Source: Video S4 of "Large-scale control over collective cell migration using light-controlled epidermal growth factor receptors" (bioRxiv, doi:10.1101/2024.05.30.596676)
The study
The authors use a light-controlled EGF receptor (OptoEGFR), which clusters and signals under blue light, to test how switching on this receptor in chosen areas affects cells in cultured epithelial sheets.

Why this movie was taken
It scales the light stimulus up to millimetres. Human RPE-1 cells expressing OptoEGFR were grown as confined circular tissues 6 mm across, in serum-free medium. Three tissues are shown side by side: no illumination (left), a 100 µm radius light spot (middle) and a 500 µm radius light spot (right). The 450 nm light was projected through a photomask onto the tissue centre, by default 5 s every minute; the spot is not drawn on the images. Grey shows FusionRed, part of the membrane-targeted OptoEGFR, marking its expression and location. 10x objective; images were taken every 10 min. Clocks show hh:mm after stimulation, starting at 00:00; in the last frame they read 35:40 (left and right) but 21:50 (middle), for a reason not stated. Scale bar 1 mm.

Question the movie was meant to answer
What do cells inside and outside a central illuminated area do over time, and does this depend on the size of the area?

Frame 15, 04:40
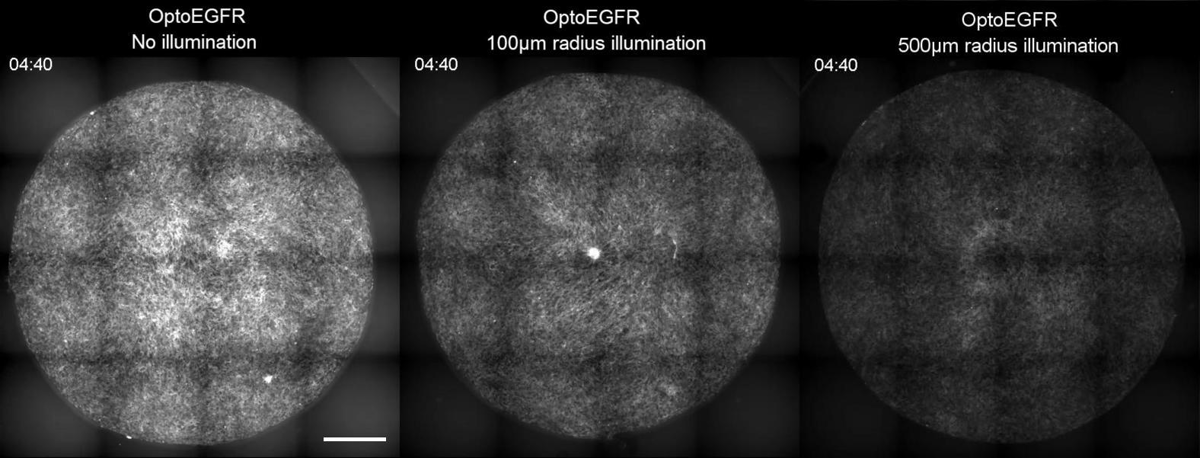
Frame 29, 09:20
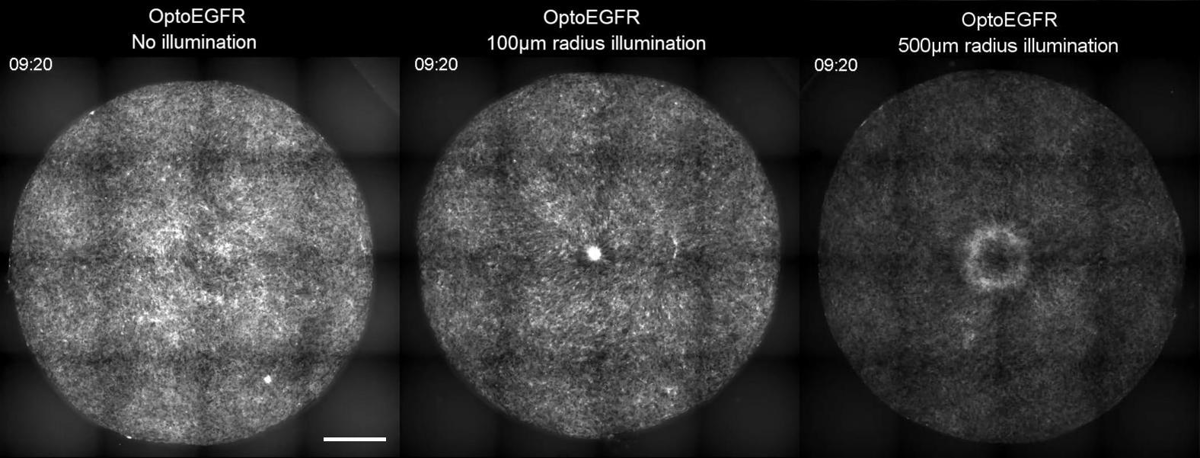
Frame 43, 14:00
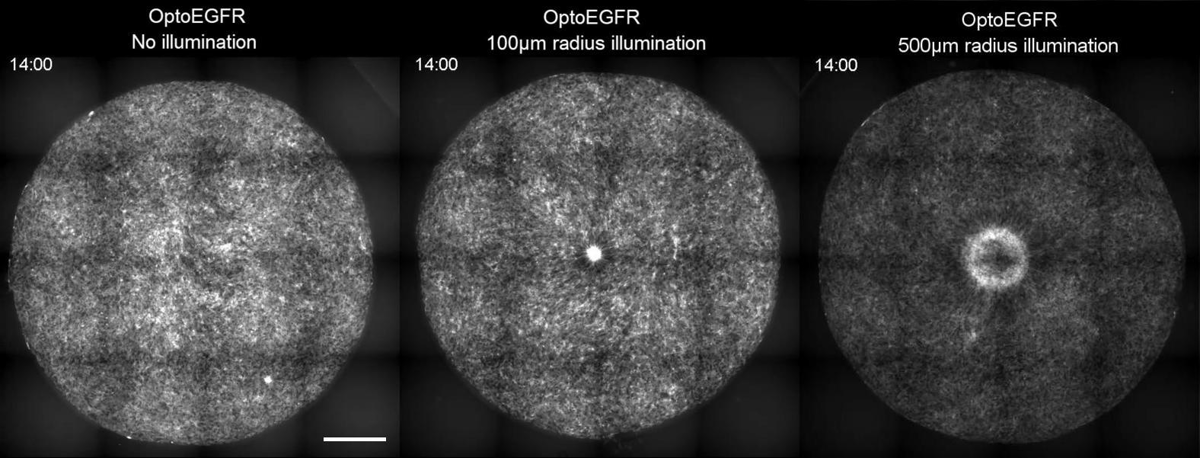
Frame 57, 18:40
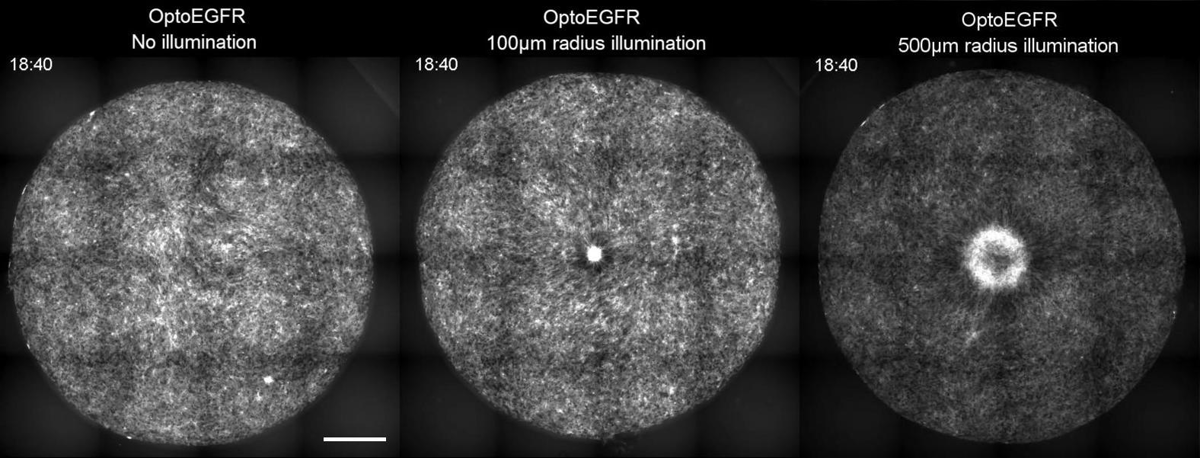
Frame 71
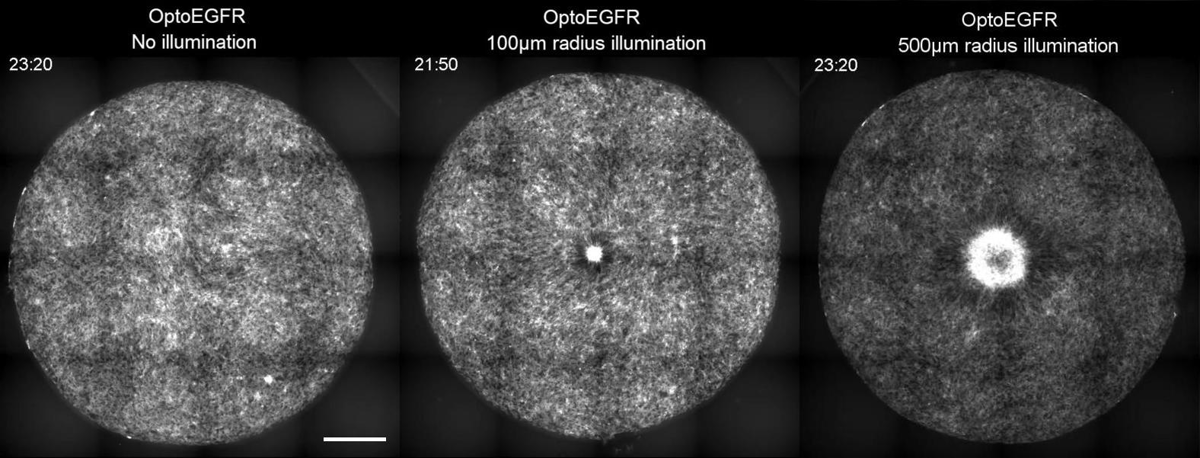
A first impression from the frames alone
Uniformly lit cells crowd first at the light edge, leaving a lagging core for about 30 hours. Frames show a partial ring by 03:00-04:00, closed by about 06:40, with its crest just inside the expected light edge. It thickens inward while the core stays dim until about 33:40. The notes measured almost no early movement of central cells and the fastest drift at and outside the edge. All lit cells should have clustered OptoEGFR, so a uniform effect of signalling (growth, expression, photoactivation) predicts an even rise. Inference: a difference in EGFR activity between neighbours gives direction, and activity alone gives little. Arrivals then stall and pack, making the lit patch a sink that loads from its rim. A tile seam darkens part of the core but does not explain a ring closed on all sides.

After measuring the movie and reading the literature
Light-driven crowding starts at spot rim, fills inward
In the one cell sheet filmed with a 1 mm wide lit disc, cells with light-switched growth factor receptors streamed in across the edge of the light and piled up there first, so a ring formed and later filled towards the middle, as the source paper already reports, plots and models.

Not testable here: receptor or PI3K activity across the edge, the beam profile, graded or annular light, and nuclei in this tissue. The cause is therefore taken from the paper; only the pattern and motion were measured, in one large-spot tissue.

Crowding does begin at the border. After correction of each radius for its starting brightness, a crest lies about 475 µm from the centre by 3-4 h while the core has barely changed, and a thinned zone opens outside. Rim exceeds core in 7 of 8 sectors up to frame 22 and in 8 of 8 by frame 28, so the ring closes by about 9 h. It survives a range of camera offsets and is absent from the one unlit tissue.

Movement matches. In the first 3 h, 11 of 12 windows at the edge and 12 of 12 just outside drift inward, against 1-2 of 12 well inside and 0-2 of 12 in the unlit tissue. Continuity using these velocities alone predicts a rim peak at 7 h and an inward-shifted crest by 19 h, close to the measured brightness inside the disc; it overpredicts just outside it (1.56 against 1.06), probably because the windows blur the sharp edge. Even growth or expression in all lit cells would not give a ring.

Parts of the first reading fail. The 30 h lag is not a measurement: the core starts twofold dark under a seam and the display clips. By 19 h the core is no longer clearly below the rim band in this tissue, though published nuclei in other tissues stay lower at 32 h. Activity without a border is not inert: the lit-all-over tissue spreads and thins. That arrivals stall and pack is untested; inward speed falls but does not reach zero.

The ring repeats in 0 of 4 other movies opened, none of which has a wide lit disc. The inhibitor movie agrees with the paper's mechanism: spots form in 7 of 7 lit panels without gefitinib or PI-103, and in 0 of 3 unlit or blocked panels. My first version of that test failed its positive controls and was replaced.

The source paper already states that tissue entered the boundary and 'gradually filled in toward the center', plots edge-peaked velocity, density and height, simulates the profile, and proposes that partly lit cells get direction while wholly lit cells do not. The nearest other paper opened, on electrotaxis, shares only the modelling framework. What remains is a caution about fill time and an untested idea of a jammed rim.

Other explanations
(a) Even growth, expression or photoactivation in all lit cells, <5% as cause of the ring: it predicts an even rise, yet rim reaches 1.60 with core 1.16, and nuclei show the same shape. A later contribution to brightness is not excluded, given the unexplained 2.7-fold far-field rise.
(b) Seam or display, <5% for the ring, but certain to contribute to the dark core and to the apparent fill time. The ring survives baseline correction and offset tests; motion is independent of brightness.
(c) Light uneven across the spot, about 5%; cannot be tested, no beam profile is shown. A threefold higher dose lowers migration, so dose shape could matter. The edge peak follows both 1 and 2 mm masks.
(d) Contraction of the lit tissue, about 5%: N-blebbistatin tissue still gathers (gain 2.70 in S7, 1 panel; N=6 in Fig. 4D).
(e) Diffusible ligand, about 3%: TAPI-1 tissue still gathers (gain 3.24, 1 panel) and a 300 µm gap blocks the effect (N=8).

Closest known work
10.1101/2024.05.30.596676 (source, opened): same movie, ring, velocity profile, nuclear profile and explanation. Nothing of substance is left as new; what I add is only the closure time in one sector, the warning that the movie's fill time is seam plus saturation, and the continuity check.
PMC10925272 (passages opened): nearest other paper opened; continuum model of collective electrotaxis with position-dependent response. Same cue-plus-density framework; different cue, and the passages read describe no light edge or ring.
PMC8473723 (not opened; abstract): light-activated FGFR2 promotes migration; the abstract opening mentions no patterned edge.
PMC8548211 (not opened; abstract): EGFR ligands and ERK waves, a mechanism the source argues against here.
None of the titles and openings returned by 8 searches described a light-edge ring.

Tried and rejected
Absolute core brightness and final fill time: seam and clipping. Bright-pixel-only profile: biased by regression to the mean. FusionRed above published nuclear density as receptor build-up: not pursued, because transport in this tissue predicts 2.07, tissues and optics differ, and the offset is unknown. First S7 measure at nominal centres: rejected because it failed its positive controls (TAPI-1 0.94 and one no-inhibitor 1.08 despite visible off-centre spots); replaced by a local search with 24 null windows per panel. Ring in 100 µm spots: none seen; S4 middle and S7 lack the resolution. Single-window speed at exact centre (4.3 µm/h) has no direction and is noise-limited.

